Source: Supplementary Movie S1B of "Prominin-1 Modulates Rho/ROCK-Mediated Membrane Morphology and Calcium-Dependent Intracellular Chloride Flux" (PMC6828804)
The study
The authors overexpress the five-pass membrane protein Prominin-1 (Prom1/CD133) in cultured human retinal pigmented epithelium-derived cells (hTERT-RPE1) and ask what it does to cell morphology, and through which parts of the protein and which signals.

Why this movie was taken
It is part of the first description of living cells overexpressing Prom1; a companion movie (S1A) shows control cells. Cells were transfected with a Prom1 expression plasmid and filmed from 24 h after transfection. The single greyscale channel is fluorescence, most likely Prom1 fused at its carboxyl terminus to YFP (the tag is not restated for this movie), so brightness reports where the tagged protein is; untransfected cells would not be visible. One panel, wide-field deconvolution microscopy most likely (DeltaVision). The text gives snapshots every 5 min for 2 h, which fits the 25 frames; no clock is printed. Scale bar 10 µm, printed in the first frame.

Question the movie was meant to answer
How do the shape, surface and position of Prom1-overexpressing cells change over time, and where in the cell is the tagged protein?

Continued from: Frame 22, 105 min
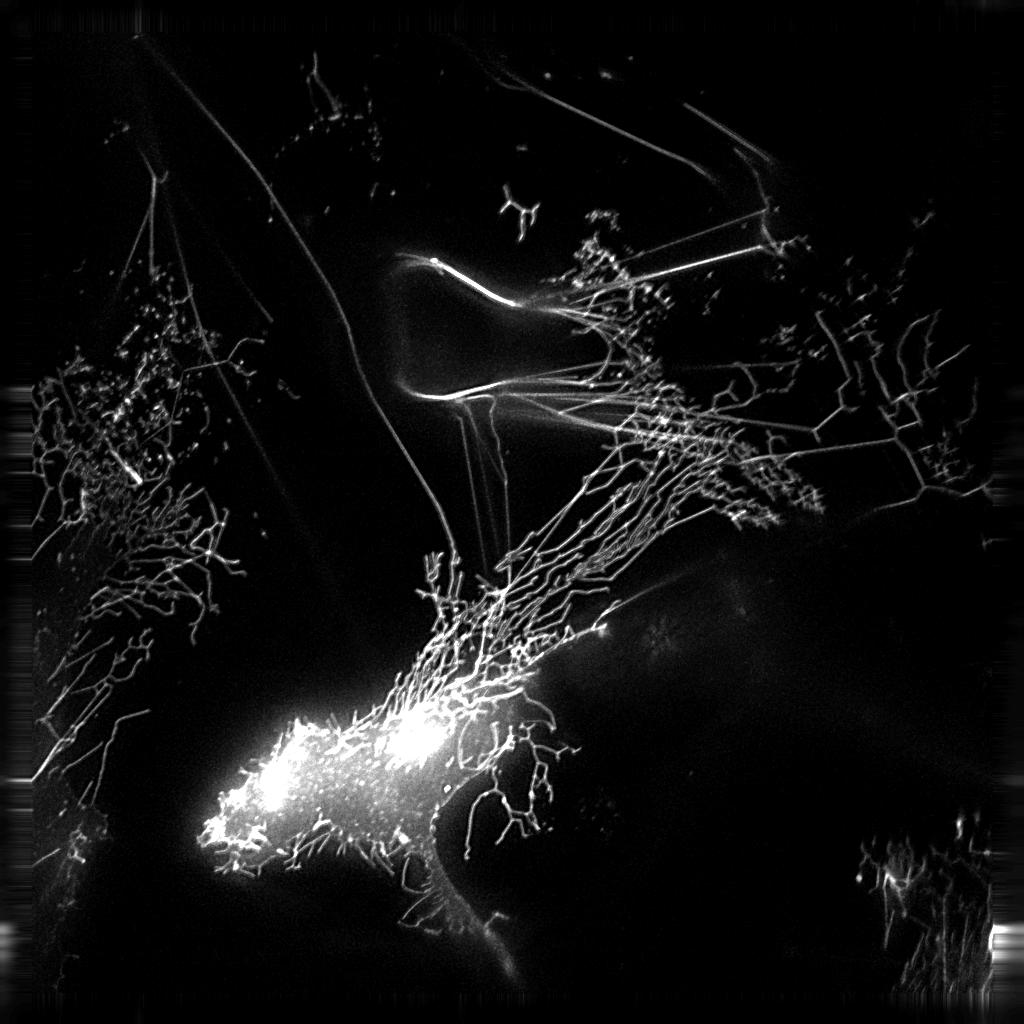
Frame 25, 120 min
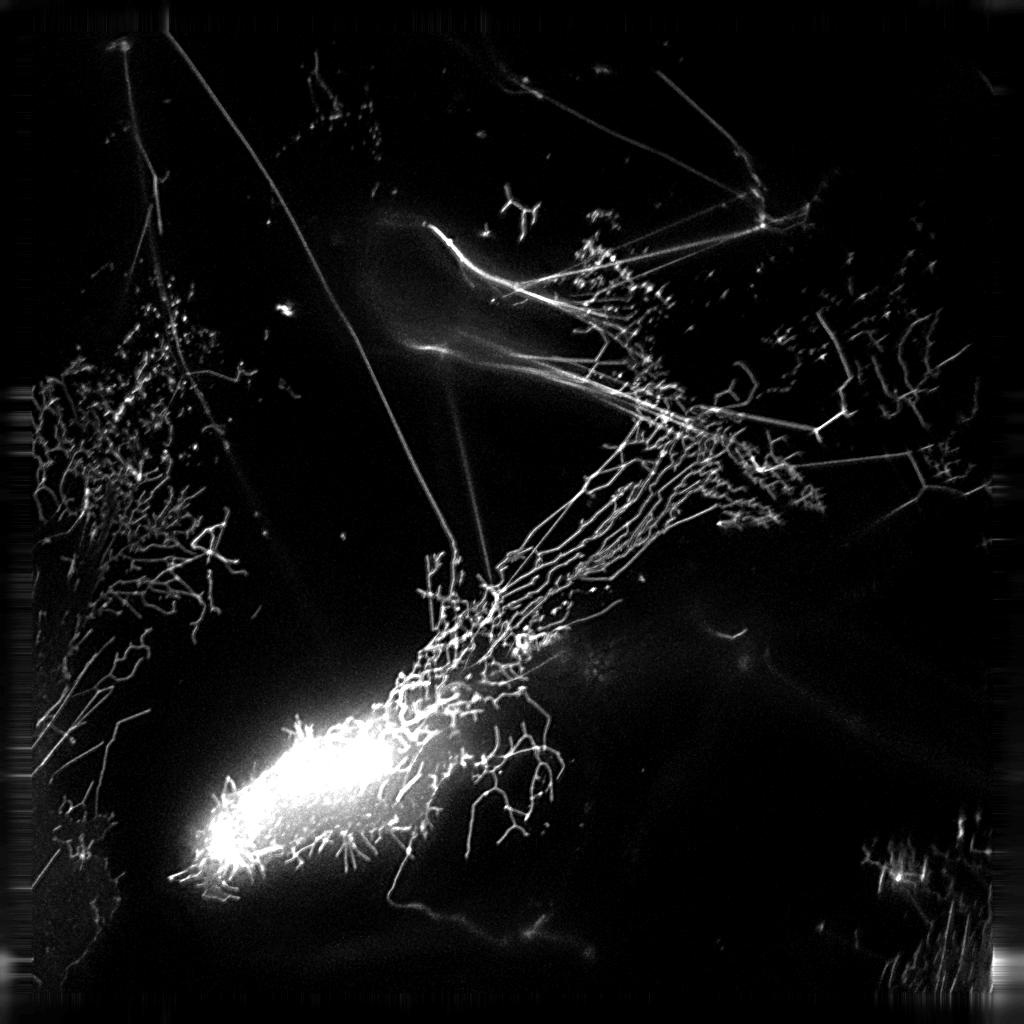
The central cell completes its choice of front by turning the abandoned arm into a tether. The arm still holds a narrow membrane web at 110 min, thins to a strand by 115 min, and by 120 min is one kinked Prom1-bearing thread. The chosen front advances several micrometres, while the two intense Prom1 masses, separate at 110 min, form one elongated mass by 115 min. Contraction probably draws the perinuclear region forward and thickens the body, though saturation hides whether compartments actually fuse. Behind it, the rear sheet narrows among fibres. A long side thread, with a curled fragment already lying beyond its far end, shortens by about 20 µm between 115 and 120 min, as a tense tube would once its last anchor fails.

The faint, cell-like outline in the fan moves on and blurs, keeping its bundles taut. The tethers from its lower bundle to the central cell's rear fibres drop from three to one, by merging or loss. The bowed rear thread kinks, then straightens, so the bow I described was temporary.

Over two hours, repeated retraction and re-protrusion, not protrusion alone, generated much of this Prom1-rich fibre network.

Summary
An RPE1 cell migrates by protruding at its front, probably through actin assembly, while contraction pulls in membrane still held by adhesions. Tagged Prom1 marks the resulting tubes. The central cell's arm collapsed into fibres by 10 min, then a fresh sheet advanced from about 20 min as the rear lobe withdrew. That sheet split by 45 min, and a neighbouring lobe became the front by 60 min. The front divided again at 75 min. The rear retracted into fibres by 90 min, the bristly lobe resumed advance after 95 min, and the abandoned arm was a single tether by 120 min. The perinuclear Prom1 mass moved about 57 µm net by 105 min, after which saturation hides it, so direction persisted although the fronts competed.

The neighbour also advanced, moving largely out of the field between 75 and 90 min and leaving a carpet of branched fibres where its body had been. Remnants changed after the cells left: some beaded or broke, some stayed fixed, and others were drawn into taut bundles, probably by dim or untransfected cells. Not every long thread was a passive remnant: one forked thread's tip moved about 17 µm outward (10–45 min).

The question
The movie answers this partly. It shows shape and position clearly: the central cell changes from elongated to multilobed to compact while advancing (0, 30, 60, 90, 120 min). Its surface carries short, often branched projections throughout, and retraction exposes much longer fibres (10–30, 85–120 min). Some short projections lie on newly advanced membrane, so not all are remnants. Tagged Prom1 is on the surface, bright along projections and fibres, in puncta, and in a saturated perinuclear mass whose compartment is unidentified. By 120 min saturation hides the cell body.

The companion control cell moves a similar distance (about 56 µm in two hours) and also trails fine fibres that gain dots, so migration, trailing fibres and dots are not unique to Prom1 cells. It keeps a smoother, more compact outline, without the thick bristling projections. Its label fills the cell interior, so thin membrane is harder to see there. In other epithelial cells, excess Prom1 increases branched microvilli [PMC10967083], but with one control cell and no expression series or actin marker, these movies cannot show that Prom1 causes the difference.

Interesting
1. Fan fibres are pulled into opposing bundles around a faint, cell-like outline (60–120 min). Unlabelled cells may mechanically remodel, and perhaps take up, Prom1-bearing remnants. I am fairly confident of pulling but unsure of uptake. Co-culturing with cells carrying a different membrane label and imaging lysosomes would test both.

2. Threads become rows of Prom1-positive dots (5–30 min), while a small branched remnant keeps its core in place for two hours, though one arm shortens. Tubes may differ in actin content, tension or adhesion. The beading is clear, its cause speculative. Actin and integrin labels, electron microscopy and laser cutting could separate these; migrasome markers would test whether dots are migrasomes, which form on retraction fibres in other cells [PMC9023195].

3. Lobes reverse fate: the narrow arm thickens at 90 min, then becomes a tether, while the contracting lobe recovers and leads. Local adhesion or contractility may decide the winner. The reversal is clear, its mechanism a guess. Paxillin and myosin reporters, with local Rac photoactivation, would test it.

